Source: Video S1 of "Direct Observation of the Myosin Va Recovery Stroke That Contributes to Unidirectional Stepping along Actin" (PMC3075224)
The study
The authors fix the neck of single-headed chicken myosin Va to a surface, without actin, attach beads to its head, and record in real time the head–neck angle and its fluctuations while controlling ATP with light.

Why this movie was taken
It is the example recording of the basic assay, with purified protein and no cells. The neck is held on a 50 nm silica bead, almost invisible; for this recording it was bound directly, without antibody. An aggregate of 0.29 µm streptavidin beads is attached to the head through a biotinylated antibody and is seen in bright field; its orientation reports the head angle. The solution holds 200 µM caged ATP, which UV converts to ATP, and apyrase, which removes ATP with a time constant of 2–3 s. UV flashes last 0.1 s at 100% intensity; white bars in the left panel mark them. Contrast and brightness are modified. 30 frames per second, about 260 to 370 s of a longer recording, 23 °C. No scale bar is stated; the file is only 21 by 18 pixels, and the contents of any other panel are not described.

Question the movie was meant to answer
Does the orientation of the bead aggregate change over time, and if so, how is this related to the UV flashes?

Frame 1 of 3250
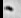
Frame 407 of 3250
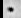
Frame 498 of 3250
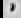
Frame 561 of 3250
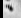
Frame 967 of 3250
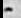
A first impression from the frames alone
The first swing to upright follows the visible flash by about 1.2 s. Seen: a flash bar is noted at frame 385, the aggregate still leans at 407 and is upright at 465 and 498. Known: UV uncages ATP here and apyrase removes it over 2–3 s. Inference: ATP arriving at the head triggered the recovery stroke while much of the pulse remained. This is one pairing, and the later swings show chance timing is possible.

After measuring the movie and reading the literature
Myosin head swings about 1 s after flash
In one recorded event, the bead on a myosin head swings to its second angle about one second after a flash of light that releases ATP, which is the response the paper itself describes, plots and averages (0.78 s over 29 flashes).

Myosin Va's head tilts against its neck when it binds ATP: the recovery stroke. The claim is that the first tilt in this recording followed a marked ATP-releasing flash by about 1.2 s and was caused by it. The decisive control, a flash without caged ATP, is not in this movie. What the movie shows is one event in one molecule.

The pixels agree. A flash bar appears in frame 385 but not in 379 or 391. The aggregate leans through 409, is intermediate at 415 and upright at 421. A classifier trained on later frames scored none of 64 pre-flash frames as upright, although one came close. The delay is 0.8-1.4 s, most likely 1.0-1.1 s, slightly shorter than stated. The axis turns by about 76 degrees and stays for 4.4 s. Background brightness does not change.

The first reader worried that later swings looked unprompted. Only every sixth frame was decoded, so half of all three-frame bars would go unseen (inference). I aligned the movie to Figure 1C using only the returns and the momentary reversal. The plotted flashes then fall 0.75-1.5 s before all three sustained swings. Anchoring on the visible bar gives 0.3-1.1 s, and the alignment misses that bar by up to 0.4 s. Random flashes would do as well within 3 s in about 1 to 7 of ten thousand trials. The visible pairing alone is weaker, with a chance of 4-7%.

Some counts go the other way. Of four upward transitions lasting more than one sample, one had no plotted flash; it ended a short reversal that the paper also marks. Two single-sample upright excursions occur near frames 2800-2845. So the link to flashes holds for the three sustained swings only.

Cause rests on the paper. All 29 full flashes in six molecules caused a swing, after 0.78 s on average. Weaker flashes delayed it or failed, the rate rises with ATP, and flashes given after the stroke moved nothing. Direct displacement by UV is unlikely because the bead waited about a second. That much ATP remained is inferred from its decay time.

The observation is real and its interpretation is right, but it is the paper's central result and this very swing is plotted. One untested loose end remains. With the quoted ATP yield and solution binding rate, binding alone predicts 0.2-0.4 s at full UV, whereas both reported averages are about 0.75 s. Calibration, diffusion into the masked centre or scoring could explain this, and Figure 3B shows no saturation. Delay distributions at several high ATP levels would test it.

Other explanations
1. Chance or Brownian swing (about 3%). For: one directly visible pairing, chance 0.038-0.066; unprompted brief upright samples do occur (2 singles). Against: all three sustained swings out of the leaning state match plotted flashes, chance 1e-4 to 7e-4.

2. UV, heat or recoil moved the bead directly (about 2%). For: no flash-without-caged-ATP control in the text read. Against: the bead stayed in its old state for about 1 s after the 0.1 s flash; the centre is masked from UV; 37 flashes in the post-stroke state moved nothing; waiting time depends on ATP.

3. Display, splice or sampling artefact (<1%). Against: no duplicates, constant background, match to Figure 1C.

The first reader's worry that the later swings came without flashes is most likely a sampling effect: a 3-frame bar is missed by 1-in-6 sampling half the time, so missing both has a 25% chance (inference). I could not see those bars.

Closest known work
PMC3075224 (source, opened) is the nearest: same molecule, recording and flash; it states and plots the response and gives its mean delay. All that is left as new is this single event's own delay, 0.8-1.4 s.

PMC3084195 (opened): the journal synopsis; heads flexed by about 90 degrees each time they were exposed to ATP; no delay.

PMC5983685 (opened at selected passages): ATP-induced recovery stroke of muscle myosin heads without actin by electron microscopy; a different myosin, imaged before, during and after ATP; the passages read give no per-molecule delay.

PMC12158783 (not opened, listing): cryo-EM of the myosin-5 lever swing on actin; a different step.

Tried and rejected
1. Looked for the other flash bars: only frame 385 carries one among kept frames and skipped frames cannot be viewed. Later delays rest on Figure 1C, to about half a second.
2. Checked the alignment against the one known flash: it misses by 8-12 frames (0.3-0.4 s).
3. Looked for upward moves without a flash: one transition ending a momentary reversal (1747-1753) and two single samples (2803, 2845). So 'no upright without a flash' is rejected; the claim is limited to sustained swings out of the leaning state.
4. Shuffled flashes over all frames and, more strictly, over leaning time only; the stricter version raises the chance values about twofold to twelvefold.
5. Tested whether the delay demands a slow step after ATP binding: one event cannot decide and the paper's averages are ambiguous.
6. Axis angle alone is unreliable when the image is nearly round, so centroid and elongation were added.
7. Five searches found no independent flash-to-swing delay for single myosin heads.

